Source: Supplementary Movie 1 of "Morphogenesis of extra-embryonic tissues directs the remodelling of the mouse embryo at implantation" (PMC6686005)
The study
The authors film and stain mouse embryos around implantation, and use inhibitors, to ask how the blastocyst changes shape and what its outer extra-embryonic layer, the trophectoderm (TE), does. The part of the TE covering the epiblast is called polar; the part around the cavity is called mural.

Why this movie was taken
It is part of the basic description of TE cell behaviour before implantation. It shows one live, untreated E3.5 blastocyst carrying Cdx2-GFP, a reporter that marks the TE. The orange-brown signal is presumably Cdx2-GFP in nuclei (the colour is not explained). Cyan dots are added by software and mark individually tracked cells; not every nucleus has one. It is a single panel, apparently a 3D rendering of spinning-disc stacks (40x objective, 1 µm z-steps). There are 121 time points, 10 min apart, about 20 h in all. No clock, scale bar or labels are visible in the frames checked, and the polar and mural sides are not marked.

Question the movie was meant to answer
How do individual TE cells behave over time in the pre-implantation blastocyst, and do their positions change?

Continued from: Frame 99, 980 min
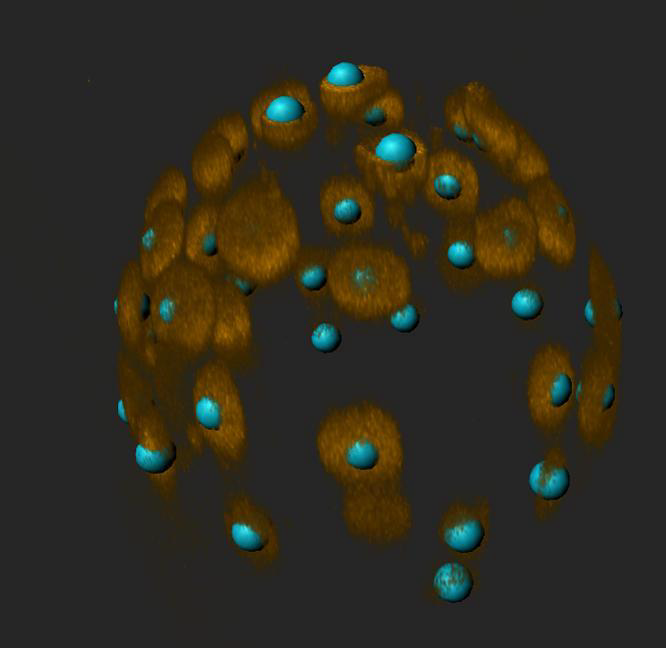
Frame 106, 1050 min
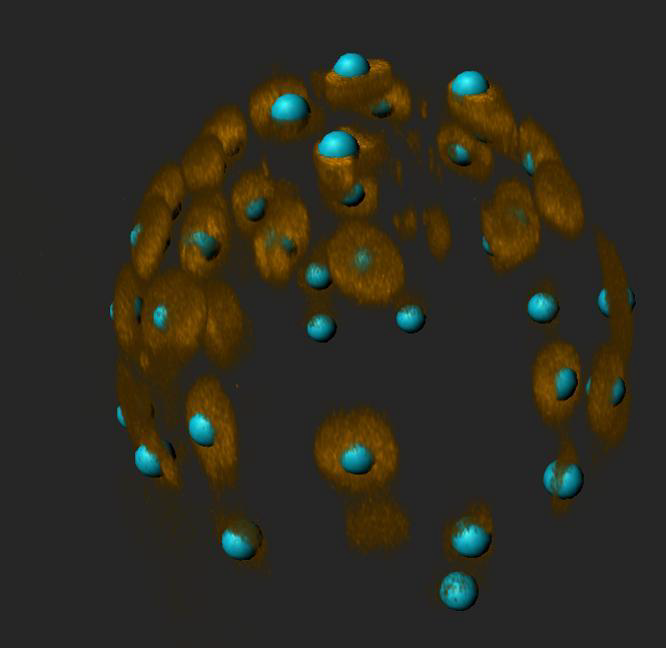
The TE resumes dividing while the blastocyst keeps inflating. A large near-face cell below the cap releases its Cdx2-GFP between 990 and 1000 min. The reporter fills a much broader cell through 1040 min, then returns to compact nuclei by 1050 min. Two, spread across the parent's former area, are probably surface daughters, although deeper nuclei showing through complicate pairing. A faint, deeper cell on the opposite side of the cap may also divide: its haze spreads by 1040 min, and a slender nucleus appears by 1050 min as its tracked neighbour shifts the other way.

The nuclear shell widens by about 3%, mostly by 1020 min, so this mitosis again does not prevent apparent refilling.

One clipped cap nucleus steadily approaches a superficial neighbour, roughly halving their spacing, while other superficial nuclei barely move. Rolling alone explains this poorly. It is the strongest sign yet of a local shift among interphase TE cells, but nuclear movement within a stationary cell remains possible, and the cell stays within the cap.

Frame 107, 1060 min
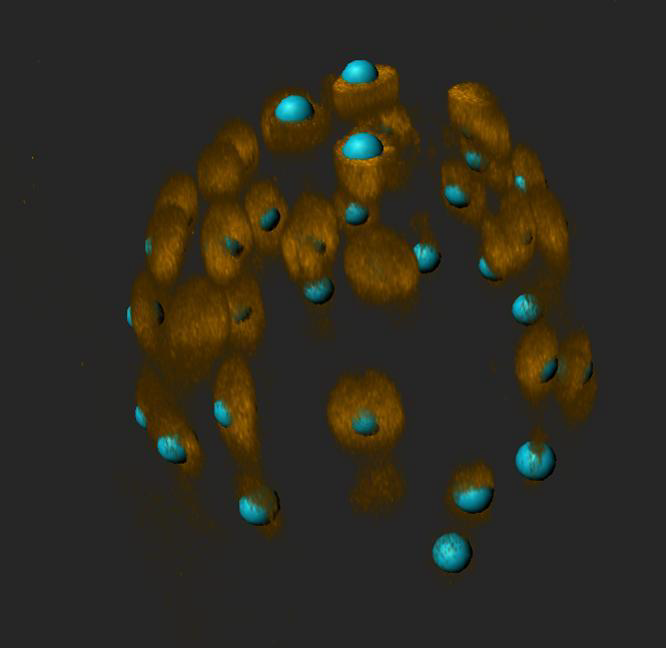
The blastocyst abruptly loses cavity fluid, in the largest single step so far. Within 10 min the nuclear shell narrows by about 10% and shortens by about 8%, undoing much of the inflation of the previous few hours. Leakage through a TE junction would act this fast; pumping and refilling took far longer.

The contraction is uneven. The central near-face nucleus and its neighbour toward the sparse end draw about 20% closer, and nuclei on opposite flanks near that end approach by roughly 13%. Superficial cap nuclei do not close in together: two keep their spacing, and the clipped nucleus that had approached its neighbour moves back away from it by about a quarter. Its approach was thus partly reversible, tied to inflation or tilt rather than to lasting migration. Stretched TE around a cavity would recoil this way, while inner cells could brace the cap. This fits the polar-cap, mural-end reading, although simultaneous tilt, which also shifts far-side tracks, exaggerates some differences.

The deflation follows the near-face mitosis, but that cell already had compact nuclei, so a causal link is only a guess. A large flank nucleus looks hazier, possibly from crowding or mitotic entry. Neighbour order largely persists.

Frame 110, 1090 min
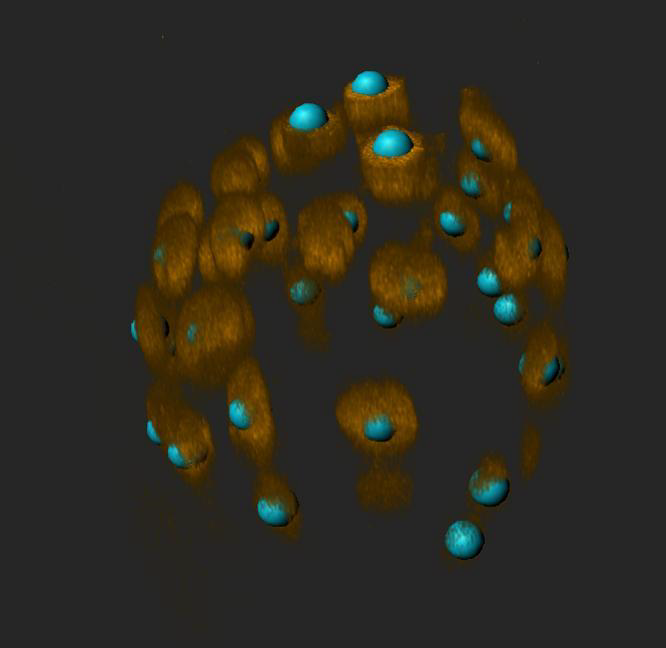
The blastocyst keeps losing cavity fluid after the abrupt deflation, then begins to refill. The nuclear shell narrows by roughly another 9% and shortens by about 5% by 1080 min, leaving it nearly a fifth narrower than at its 1040 min peak. It then widens by 2-3% in the last 10 min, the first hint that pumping again outpaces leakage. The two near-face nuclei below the cap draw about 7% closer, consistent with further recoil.

Rolling accounts for part of the narrowing. Near-face nuclei drift toward one flank while a far-side cell passes behind one of them the other way, and two nuclei on that flank come into overlap. Cap nuclei also shift by different amounts, as tilt would produce.

The large flank nucleus that looked hazy at 1060 min is rounded and bounded again by 1080 min, without a clear daughter pair. Crowding is therefore likelier than mitosis. One track near the sparse end stops, but faint Cdx2-GFP remains there, so cell loss is not shown.

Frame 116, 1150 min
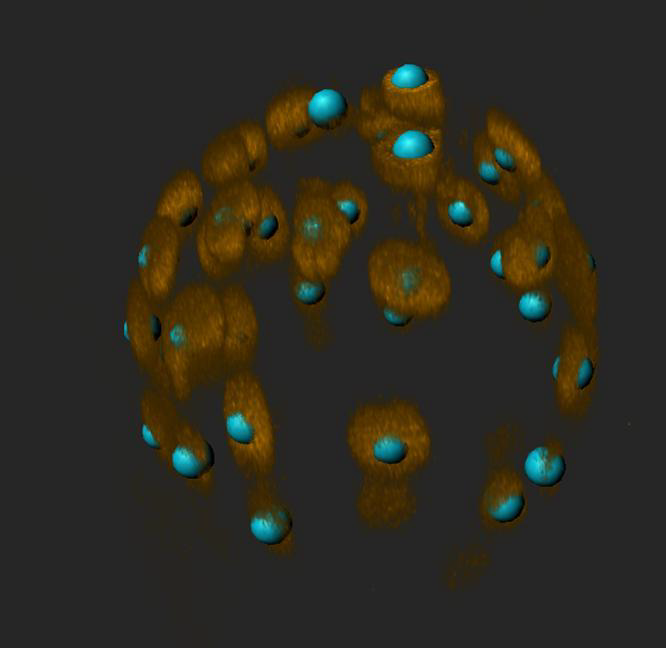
The TE refills the cavity after the deflation, presumably by renewed ion pumping. The nuclear shell widens by about 8% in small, steady steps, much slower than the fluid loss and recovering roughly half of it. The central near-face nucleus and its neighbour toward the sparse end move about 16% apart, while two clipped cap nuclei separate by only about 5%. This mirrors the uneven recoil and again fits stretchable mural TE and a braced cap, though rolling contributes: overlapping flank nuclei separate and a deep cap nucleus emerges.

One faint, probably far-side cell may be dividing. Its track stops by 1100 min as diffuse Cdx2-GFP appears nearby. A hazy body is clear at 1110-1120 min, fragments into dim patches by 1130 min, and a track resumes near the original site at 1140 min. Mitosis is plausible, but its displacement and unclear sister leave drifting cell material possible. The other new track marks a pre-existing faint nucleus, not a daughter. One cap marker has slipped to its nucleus's edge, so marker movement there does not prove migration.

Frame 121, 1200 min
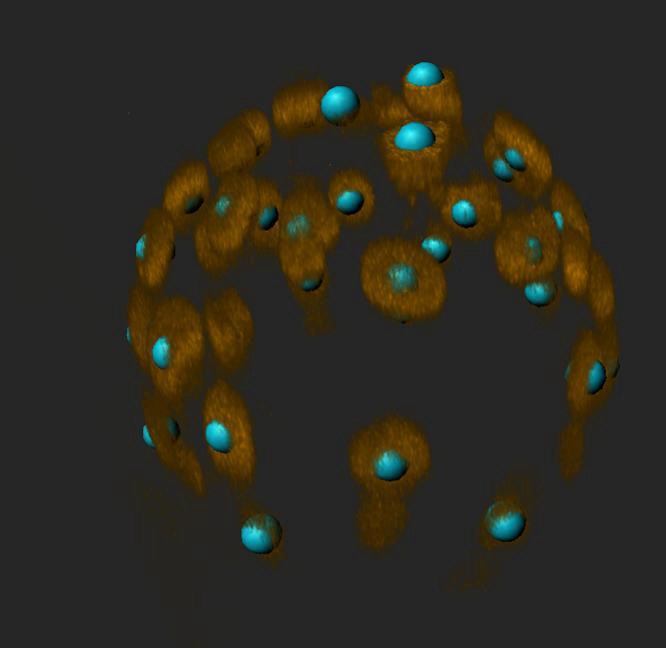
The TE keeps refilling the cavity, presumably by ion pumping. The nuclear shell widens by about 4%, which with the previous gain regains about two-thirds of the width lost between 1040 and 1080 min. The central near-face nucleus and its neighbour toward the sparse end move about 11% apart, and two touching flank nuclei separate, while the two clipped cap nuclei do not. This again fits stretchable mural TE and a braced cap, though rolling contributes.

One flank cell near the cap probably divides: its Cdx2-GFP is broad and smooth until 1180 min, then separates into narrow nuclei by 1190-1200 min as a new track starts. Unmasking of overlapping nuclei remains possible. A far-side marker behind the central nucleus also shifts abruptly, but its hidden reporter leaves division unproven. Two sparse-end tracks stop, yet dim signal remains, so cell loss is not shown.

Over 20 h, TE cells divide, the sheet repeatedly stretches and recoils, and neighbours mostly keep their order. Cells also shift collectively: between 160 and 430 min, followed nuclei on both faces moved toward the sparse end while the shell's two ends stayed in place. Rolling cannot do this; TE flow away from the cap can. If the cap is polar, the flow is directed toward mural TE, but the boundary is unmarked, so crossing is not shown.

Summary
The TE is a sealed epithelium that encloses the cavity, and its cells presumably inflate it by pumping ions that draw in water. The nuclear shell repeatedly widened slowly over one to four hours and narrowed within 10-40 min. It grew about 17% to 160 min, then likely lost fluid at 160-180, 320-330, 430-440, 600-620, 720-730, 820-830 and 1040-1080 min. The first losses were 5-7% of width; the last was largest, about 19%, and two-thirds of it was regained by 1200 min. Central nuclei drew together and spread again with several of these changes, consistent with a stretchable sheet.

Meanwhile TE cells divided. Their Cdx2-GFP spread through the cell as the nuclear envelope broke down, then gathered into daughter nuclei, usually within 30-60 min. The first clear division ended by 430 min, after two fluid losses, so mitosis is not required for them. Most of the clear ones followed between about 480 and 910 min, with another ending at 1050 min. Daughters often appeared to stay at the surface, and undivided neighbours mostly kept their order.

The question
TE cells divide individually, their daughters separate, and their positions change collectively. The best evidence comes from 160 and 430 min, when the shell has the same width and length. Three near-face nuclei lie 9-20% of its length closer to the sparse end at 430 min, and three far-side nuclei 6-9% closer, while two just below the cap move only 1-4% and the shell's ends stay put. Rolling moves the two faces oppositely, and a whole-embryo shift would move all nuclei alike, so neither explains this. Flow of TE away from the cap does, probably from polar toward mural TE. After 600 min several near-face nuclei continue that way but far-side ones do not, so rolling contributes more. A local approach between cap nuclei (980-1050 min) was partly undone at the next deflation. Crossing from polar to mural is not shown, because the boundary is unmarked, membranes are invisible, tracking is incomplete and rotation is uncorrected.

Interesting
First, recoil at 1060 min was uneven: central nuclei drew about 20% closer, while superficial cap nuclei showed no consistent closing. Inner cells may brace polar TE while mural TE stretches. I am moderately sure of the difference, less of the cause, since tilt contributes. Membrane and epiblast markers, with laser cuts or controlled deflation, would test it.

Second, both central cells divided with daughters aligned between cap and sparse end, from broad, incompletely rounded cells (660 and 710 min). Stretch, or the flow itself, may orient TE division and move daughters toward the mural side. Confidence is low with two cells. Spindle imaging in inflated and ouabain-treated embryos would test this.

Third, small Cdx2-GFP-positive bodies persist beneath the cap, clearer from about 240 min and still visible at 800 min. They could be debris from dying cells or residual Cdx2 in inner cells. I am fairly sure they exist, unsure of their identity. Caspase reporters, DNA and NANOG or GATA6 staining would distinguish these.

